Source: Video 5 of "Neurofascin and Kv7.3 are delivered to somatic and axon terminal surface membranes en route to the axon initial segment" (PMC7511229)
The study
The authors use live imaging and photobleaching in cultured neurons to ask how membrane proteins, including Neurofascin186 (Nfasc186), reach the axon initial segment (AIS), a domain of the proximal axon.

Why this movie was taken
Cultured cortical neurons (the standard cultures are from newborn rats) express Nfasc186 fused to super-ecliptic pHluorin (SEP), a pH-sensitive GFP used to report protein at the cell surface; SEP inside acidic vesicles is dark. Imaged at the AIS at 5 days in vitro, by widefield microscopy at 37 °C. Colours look like an intensity scale (dark/purple low, yellow/white high; not stated). Top: FRAP, the boxed region is bleached with a 473 nm laser near the start. Bottom, another axon: FRAP-FLIP, the central white box is bleached likewise and the two flanking yellowish boxes are then bleached repeatedly. One frame per 2 s; printed clock 00:00 to 10:08 min. Scale bar 2 µm.

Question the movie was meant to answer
How does the surface signal in the central box change over time after bleaching, with and without repeated bleaching of its flanks?

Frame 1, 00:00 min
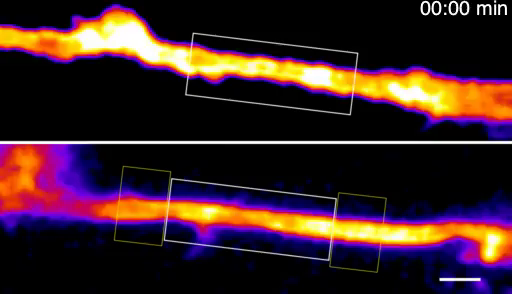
The proximal axon of each neuron carries Nfasc186, a cell adhesion molecule of the AIS, where action potentials start. From other work, Nfasc186 binds ankyrin-G through its cytoplasmic tail, and ankyrin-G ties it to the submembrane spectrin-actin lattice. This anchoring slows its movement, and at 5 days in vitro the domain is still maturing, so a mobile pool probably coexists with the anchored one.

New surface molecules could arrive in two ways: vesicles could fuse locally, exposing SEP to neutral medium so that it lights up, or Nfasc186 inserted elsewhere could diffuse in along the membrane. Bleached SEP stays dark, so any regained signal must come from unbleached molecules. In the upper axon both routes remain open. In the lower one, repeated flank bleaching should darken molecules diffusing in, leaving mainly local insertion, because SEP in acidic vesicles absorbs little of the bleaching light.

Both axons still look unbleached: Nfasc186 signal runs without a gap through the central boxes and, below, through both flanks. It is uneven, with stronger patches and swellings that may reflect local density or simply more membrane in the widefield focus. The lower axon also carries a thin, weakly labelled side process within its box. One frame cannot tell anchored from mobile Nfasc186.

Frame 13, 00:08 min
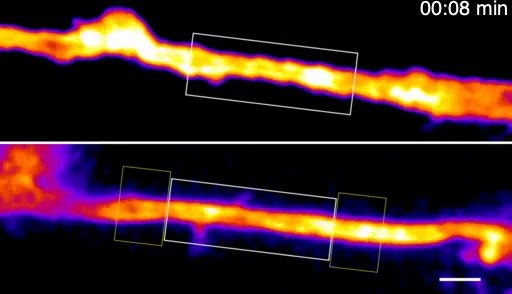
Neither axon has been bleached yet, so these eight seconds serve as a baseline: surface Nfasc186 holds a steady level and distribution through the central boxes and the lower flanks. The stronger patches and swellings keep their places along each shaft, with only small flickers in brightness, so imaging alone is not visibly draining the signal. This stability fits molecules held by the ankyrin-G scaffold, but does not prove it. Diffusing molecules that swap places, or insertion balanced by endocytosis, would leave the same steady picture, and bleaching is needed to expose that exchange.

The thin side process of the lower axon does move, swinging from a slant to nearly perpendicular to the shaft, while a faint, short protrusion becomes clearer on the opposite side. These are probably filopodia driven by actin turnover, with some surface Nfasc186 in their membrane. The neighbouring shaft stays put, so their motion does not noticeably disturb the AIS membrane.

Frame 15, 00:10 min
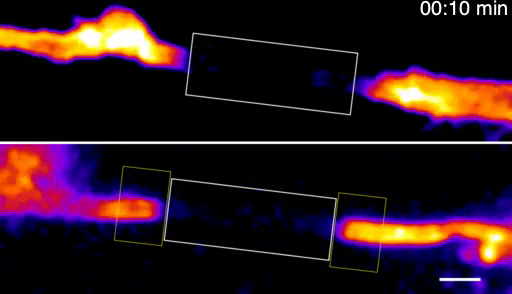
The laser has now erased the fluorescence of nearly all visible Nfasc186-SEP in both central boxes, between one frame and the next. No cellular process is likely to clear that much protein in 2 s, and the bleached molecules are presumably still in the membrane, bound to ankyrin-G as before but invisible. The lower axon's side process and opposite protrusion go dark with the shaft. Only traces remain, including a faint spot in the upper axon where its brightest patch had been, probably incompletely bleached molecules rather than new arrivals.

Outside the boxes, Nfasc186 keeps its pattern, so both axons hold unbleached molecules on either side. The signal fades over a short stretch at each border, which probably reflects laser spill, though some exchange by diffusion within 2 s could contribute. The lower flanks remain largely bright, so their repeated bleaching has not visibly begun. The two axons therefore start recovery from a similar, almost dark state.

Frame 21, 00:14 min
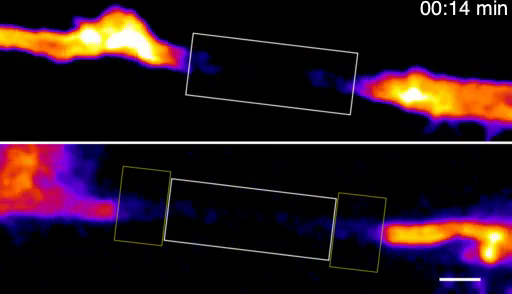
The lower axon's flanks have now lost most of their visible Nfasc186-SEP to the laser: a first pulse leaves about a fifth to a quarter, and two seconds later only about a tenth remains. The protein is presumably still in the membrane. The outer shaft next to each flank already dims too, by roughly a tenth to a fifth and most near the border, which fits laser spill, mobile Nfasc186 slipping into the bleached zone, or both. The central box is now separated from the remaining bright pool by about 2.4 µm of darkened membrane on each side. If mobile Nfasc186 diffuses at roughly 0.1 µm²/s (my assumption), crossing would take tens of seconds, long enough for repeated pulses to catch most molecules.

In the upper axon, faint signal lies just inside both borders while the middle stays dark. This could be the first Nfasc186 diffusing in, but it is near the flicker level, and the patch near one border was already there after bleaching. Neither central box shows clear recovery or a distinct insertion event yet, as expected after only four seconds.

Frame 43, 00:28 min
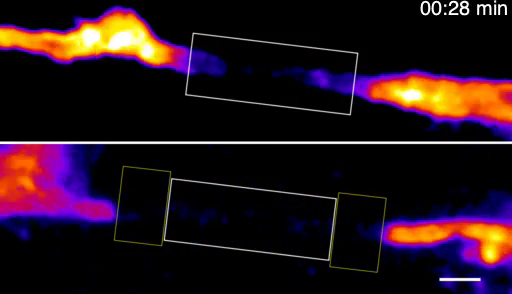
In the upper axon, unbleached Nfasc186 is now spreading into the bleached membrane from both sides. The faint signal inside each border has strengthened over several frames and reaches about 2 µm inward, while the middle shows only weak specks. This supports the earlier hint of entry. Recovery graded from the edges is what lateral diffusion predicts, and 2 µm in 18 s after bleaching roughly fits the assumed 0.1 µm²/s. The brighter patch near one border was there from the start, so it may reflect more membrane or residual fluorescence rather than vesicle fusion.

The lower axon's central box gains nothing, even near its ends, where the upper axon already recovers. Its specks lie along the shaft, so they are probably Nfasc186 that escaped bleaching, and together they fade slightly. Its flanks have darkened further under repeated bleaching, leaving no bright membrane next to the box. The outer shaft beyond both flanks loses another tenth to a fifth of its signal, somewhat more on the side away from the soma-like region, probably because mobile molecules wander into the bleached zone, although laser spill could contribute. The contrast between the axons thus already favours lateral entry.

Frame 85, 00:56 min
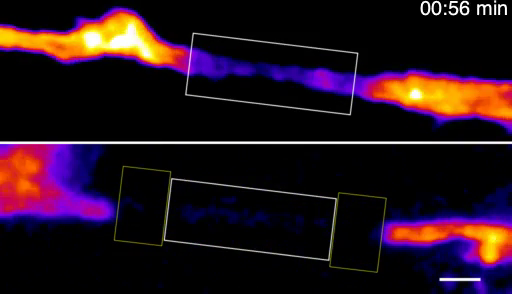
In the upper axon, Nfasc186 diffusing in from the two ends has now probably met in the middle. The edge signal strengthens first, a faint thread bridges the centre by about 00:38, and by 00:56 signal runs unbroken, still weakest midway. The midpoint is about 4 µm from either border and has regained roughly a tenth of its original signal. A fully mobile population at the assumed 0.1 µm²/s would have regained about 17% in 46 s, so the deficit is mostly diffusion still under way, with some bleached Nfasc186 perhaps held on ankyrin-G. No large, lasting spot appears. That says little about fusion, because events at the soma and axon terminal in this study mostly fade within about half a second, faster than one frame here.

The lower axon's central box holds only faint specks along the shaft. They look slightly more continuous in this frame, but their average level drifts down, as expected for leftover rather than newly inserted molecules. The upper box, with its flanks left alone, has already filled over the same time, so the contrast favours lateral supply, though laser spill could also suppress recovery. The outer shaft dims by another tenth to a sixth on both sides, consistent with mobile Nfasc186 draining into the bleached zone.

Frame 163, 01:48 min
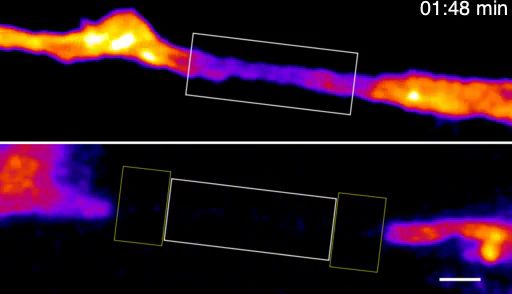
Unbleached Nfasc186 keeps moving into the upper axon's bleached membrane, and the gradient is flattening. Signal rises gradually along the whole segment and stays strongest near the two ends, while the middle doubles to a continuous, still weaker band. By 98 s, molecules diffusing at the assumed 0.1 µm²/s would typically have travelled about 4 µm, and the midpoint's mobile pool should likewise double in this interval, from about 17% to 35% recovered. A brighter spot near the middle at 01:14 lasts a single frame. It is close to the flicker level, so it neither shows nor excludes a brief vesicle fusion.

The lower axon's central box still gains nothing. The specks along its shaft thin to about half their level just after bleaching, so they behave as a leftover that drains or fades, not as a growing inserted pool. Local insertion therefore supplies little visible Nfasc186 over this period, unless stray laser light erases it. The outer shaft keeps dimming on both sides, by about a fifth in 52 s, while the upper axon's neighbouring shaft loses only a few percent. This fits mobile Nfasc186 draining into the flanks from both directions, though laser spill probably adds to the loss nearest the borders.

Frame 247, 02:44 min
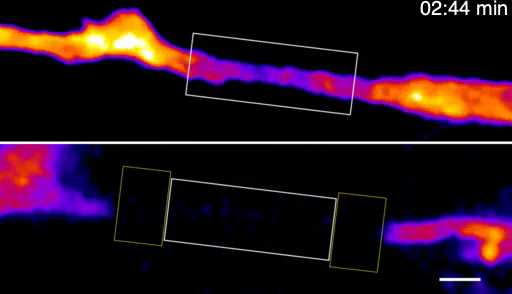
Unbleached Nfasc186 continues to enter the upper axon's bleached membrane, now at a slower pace and by similar amounts along its whole length. The midpoint rises by about a third, to roughly a quarter of its original signal, and stays the faintest part. At the assumed 0.1 µm²/s, its mobile pool would rise from about 35% to 46% recovered, a similar proportion, so diffusion still describes the course well. The segment is much dimmer than its neighbours, partly because diffusion is unfinished and partly, probably, because some bleached Nfasc186 stays anchored. The patches along the middle emerge gradually, so uneven membrane or ankyrin-G sites are the simplest reading, though fusions briefer than one frame could be missed. Beyond the box, a thin filopodium-like process extends, changes angle and largely withdraws.

The lower axon's central box still shows only sparse, shifting specks. Its outer shaft loses about another fifth on both sides, graded toward the flanks. The upper neighbouring shaft holds its signal to within a few percent apart from one fading spot, so general imaging loss is unlikely to explain this. Continued drainage of mobile Nfasc186 remains the better explanation, with laser spill probably contributing.

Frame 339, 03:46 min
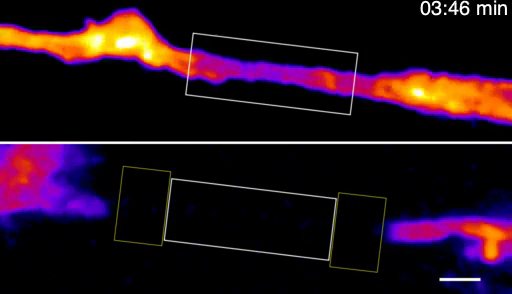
Unbleached Nfasc186 is still seeping into the upper axon's bleached membrane. The midpoint gains about a fifth over a minute, reaching roughly 30% of its original signal, and the patchy centre becomes a more even band. At the assumed 0.1 µm²/s, its mobile pool would rise from about 46% to 53% recovered, so a slowing tail is expected. The strongest patch, near the border away from the swelling, wavers in brightness but stays close to its place. Uneven membrane or local retention is the simplest explanation, though a brief fusion could fall between frames. The lasting deficit against the bright neighbours combines unfinished diffusion with a probable anchored, bleached fraction.

The lower axon's central box gains nothing; its specks are sparser. With its flanks left unbleached, this box of equal length should have recovered as the upper one does, to about half of the mobile pool at its midpoint, so the block on lateral supply looks effective, barring laser spill. The outer shaft dims by almost another fifth on both sides, much the same proportion as in the previous minute, so drainage of mobile Nfasc186 has not yet run out.

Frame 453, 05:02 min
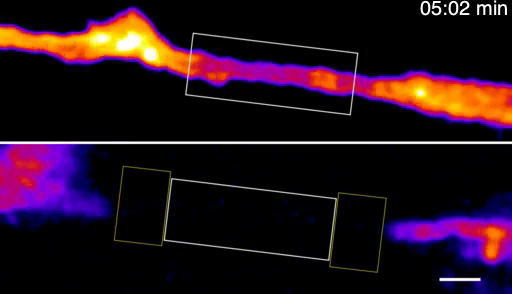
Unbleached Nfasc186 is still accumulating slowly in the upper axon's bleached membrane. The midpoint brightens by about a tenth, and the patches near the two ends strengthen unevenly, wavering from frame to frame but staying close to their places. At the assumed 0.1 µm²/s, the midpoint's mobile pool would rise only from about 53% to 60%, so this small gain still fits diffusion. The fixed patches probably mark extra membrane or sites where arriving molecules are retained. Slow local insertion there cannot be excluded in this axon alone.

The lower axon's central box remains almost dark nearly five minutes after bleaching, although a box with unbleached flanks should by now have regained about 60% of its midpoint's mobile pool. Its outer shaft dims further on both sides, again by about a fifth to a quarter. Mobile Nfasc186 is probably still draining into the flanks, perhaps joined by molecules slowly released from ankyrin-G, with laser spill contributing near the borders. The loss falls off with distance: about a seventh of the original signal remains just outside the flank on the side away from the soma-like region, about half some 4 µm farther out. The upper axon's neighbouring membrane stays bright, arguing against general imaging loss.

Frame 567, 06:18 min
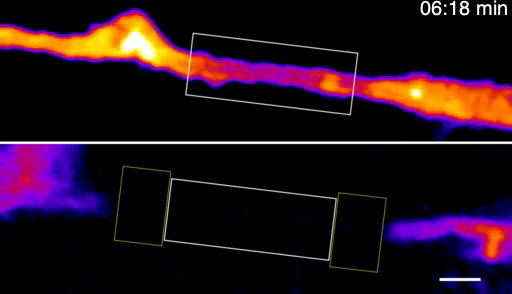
Lateral exchange in the upper axon has entered its slow tail. Unbleached Nfasc186 gains about a tenth along the swelling-side half and the midpoint over 76 s, and less toward the other end. At the assumed 0.1 µm²/s, the midpoint's mobile pool would rise from about 60% to 64%, so the gain is small but in line with continued diffusion. The patch away from the swelling changes shape and ends a little brighter, without obvious travel, so membrane folding or local retention still fits best. In the swelling, separate bright spots gather into one larger bright zone, probably as membrane rearranges, and a short, filopodium-like process grows from the opposite neighbouring shaft.

The lower axon's central box still gains no sustained signal, although with unbleached flanks about 64% of its midpoint's mobile pool should by now be back. The outer shaft loses another fifth to a quarter on both sides, including a patch near the flank away from the soma-like region, consistent with continued slow drainage of Nfasc186 plus some laser spill.

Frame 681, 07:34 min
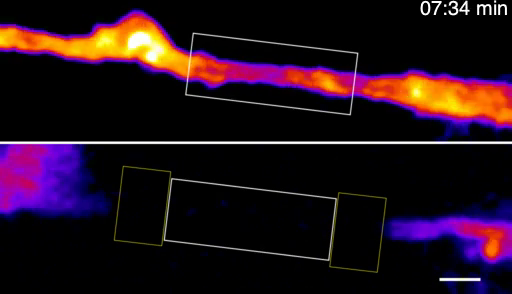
A travelling bulge now passes through the upper axon's bleached segment. From about 06:40 to 07:20 the shaft widens locally by roughly a sixth while its centre dims, and this widening moves away from the swelling, covering about 6 µm at roughly 0.15 µm/s and crossing the far border. The membrane on either side is pushed outward and settles back behind it, which suggests a large unlabelled organelle squeezing along the axon. Nothing here identifies it. From other work, axon diameter varies with the distribution of organelles and actomyosin tension (PMC6131297).

Unbleached Nfasc186 makes a small, uneven gain meanwhile. The midpoint barely changes, as expected with a predicted rise of only 64% to 67% of its mobile pool, while the patch near that border lengthens inward and the shaft just outside becomes dimmer and patchier. The passing bulge probably contributes to this rearrangement, so the patch gain is weak evidence for either retention or insertion. In the swelling, the bright zone partly separates again, and the filopodium-like process persists, changing shape.

The lower axon's central box still shows only transient specks, although unbleached flanks should have allowed about 67% recovery of its midpoint's mobile pool. Its faint outer shaft continues to lose about a sixth to a fifth of its signal.

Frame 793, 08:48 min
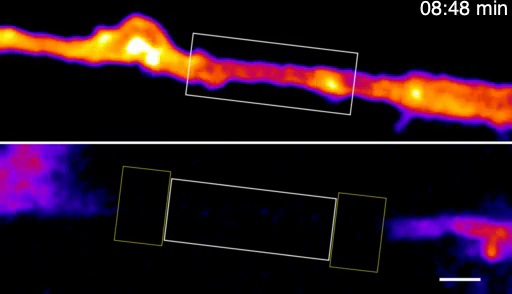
Unbleached Nfasc186 becomes more evenly spread through the upper axon's bleached membrane. The middle brightens by about a tenth, mostly around 08:00 to 08:20, leaving a more continuous band. At the assumed 0.1 µm²/s, the midpoint's mobile pool would rise only from about 67% to 69%, so membrane movement or focus may add to this gain. The elongated patch near the other border draws into a compact, brighter spot, mostly after 08:24. Its inward extension at 07:34 was therefore temporary, which favours rearranging membrane or clustering Nfasc186. The spot builds over several frames, though slow insertion remains possible. On the neighbouring shaft, filopodium-like processes come and go, leaving one prominent by 08:48.

Another dim-centred bulge moves along the shaft on the far side of the swelling between about 07:35 and 07:55, heading toward the swelling at about 0.1 µm/s. It resembles the one that crossed the bleached segment, so large cargo probably travels this axon repeatedly in the same direction.

The lower axon's central box still shows only transient specks, although unbleached flanks should have allowed about 69% recovery of its midpoint's mobile pool. Its outer shaft, already very dim, still loses about a sixth to a fifth.

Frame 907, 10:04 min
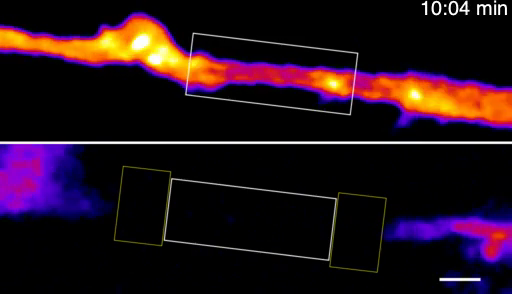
A second bulge sweeps through the upper axon's bleached segment, larger and faster than the first. It appears near the swelling-side border by about 09:05, enters the narrow middle near 09:18, and crosses the far border by about 09:40, moving some 8 µm in under 30 s, roughly 0.3 µm/s. The shaft widens by up to about 30% and its centre dims while both edges move outward, then relaxes behind it, again suggesting a large unlabelled organelle pushing the membrane aside.

As it passes, the compact spot near the far border broadens and dims, then tightens again, ending only slightly brighter, so membrane displacement explains that change better than insertion. A short protrusion grows from the shaft at this spot by about 09:54, which favours extra membrane there. Nfasc186 gains at the swelling-side border, where the swelling is also edging closer. The midpoint, nearly level, has regained a little under half its original signal. A fully mobile population at the assumed 0.1 µm²/s would reach about 71%, so both unfinished diffusion and an anchored fraction probably contribute to the deficit. The neighbouring filopodium-like process shrinks, regrows by 09:52 and shortens again.

The lower axon's central box remains dark, although unbleached flanks should have allowed the same 71% at its midpoint. Together, the axons favour lateral diffusion as the main visible supply of surface Nfasc186. Laser spill, possible light damage and having only one axon per condition limit that conclusion.

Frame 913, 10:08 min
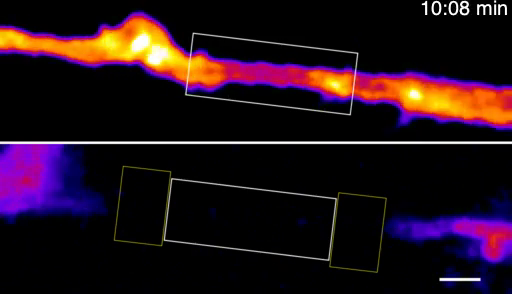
Neither axon changes detectably in these last four seconds, as expected so late in recovery: at the assumed 0.1 µm²/s, the midpoint's mobile pool would gain well under 1%. In the upper axon, unbleached Nfasc186 still forms a continuous band, stronger toward both ends and weakest midway. A slightly brighter point in the middle at 10:06 is gone by 10:08, and the swelling's two bright spots brighten within their usual flicker, so neither is evidence of vesicle fusion.

The lower axon's central box shows only faint specks that change place between frames. Nfasc186 inserted into the membrane and held by ankyrin-G should instead persist and build up. Over ten minutes, then, lateral entry probably supplies most of the visible recovery. Very slow insertion could still lie below the display's dark cutoff, or be erased by stray laser light.

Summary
Nfasc186 in the surface membrane of these young axons behaves as at least partly mobile. From other work, ankyrin-G anchors it to the spectrin-actin lattice, but at 5 days that anchoring is probably incomplete. Both axons hold a steady signal until the laser darkens the central boxes at 00:10; by 00:14 the lower flanks are dark too.

In the upper axon, unbleached Nfasc186 enters from both ends, reaching about 2 µm inward by 00:28 and forming a continuous thread by 00:56. The middle fills last and gains progressively more slowly, to roughly a quarter of its original signal by 02:44 and a little under half by 10:08. This edge-first course fits lateral diffusion of roughly 0.05 to 0.1 µm²/s, with about 60 to 75% of the molecules mobile; rate and fraction trade off and cannot be separated well here. Late on, two dim-centred bulges travel through the segment away from the swelling.

In the lower axon, the faint specks left after bleaching lie along the shaft and fade roughly tenfold instead of growing. The shaft beyond both flanks dims steadily from about 00:14, most near the flanks. Mobile Nfasc186 probably drains into the bleached zone, with laser spill contributing near the edges.

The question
With unbleached flanks, surface signal returns gradually from the edges (00:28, 02:44) and partially by 10:08. With repeated flank bleaching, it shows no sustained return (00:28 to 10:08). The movie answers the descriptive question clearly for these two axons.

It answers the underlying question, how Nfasc186 arrives, only partly. The contrast favours lateral entry over local insertion as the main visible supply within ten minutes. Single fusions could be missed, since events elsewhere in this study mostly last about half a second or less, but inserted molecules that stayed should still accumulate. In DRG axons, the same method blocked recovery at early node clusters while transport vesicles kept moving (PMC8289411), which makes light damage a weaker explanation. Stray light could still suppress recovery in the lower axon, slow insertion could sit below the display cutoff, and there is one axon per condition. The remaining deficit above could be anchored bleached protein, unfinished diffusion, or both.

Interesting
1. A patch near the upper axon's border away from the swelling recovers more than the shaft just outside (07:34, 10:08). It lies within about 0.7 µm of a bright patch seen before bleaching and sprouts a short protrusion near 09:54. Extra membrane now seems likelier than retention, with low to moderate confidence. Test with a membrane marker, labelled ankyrin-G and an Nfasc186 mutant that cannot bind it.

2. The lower axon loses signal far beyond its flanks: by 10:08 less than a tenth remains next to them and about half remains roughly 4 to 6 µm away. The mobile pool may extend well beyond the segment examined. In this study's distal-axon bleaching movie, signal also drains far from the bleached box while a control axon loses only about a tenth to a fifth over five minutes. I am moderately confident for the shaft, less so for the soma-like region, where imaging loss or focus may contribute. Test by tracking single surface molecules, and by applying the same flank light to a fixed or distant axon.

3. Bulges with a dim centre move along the upper axon in one direction, widening the shaft by about 15 to 30% (06:40 to 07:20 and 09:05 to 09:45 through the bleached segment, about 07:35 to 07:55 on the far side of the swelling), at roughly 0.1 to 0.3 µm/s. The swelling itself shifts about 0.9 µm the same way while a bright spot beyond the box stays nearly still. Large organelles pushing the membrane outward would explain the bulges. The movement is certain, its cause is not. Test with organelle and microtubule markers, and actomyosin inhibition.

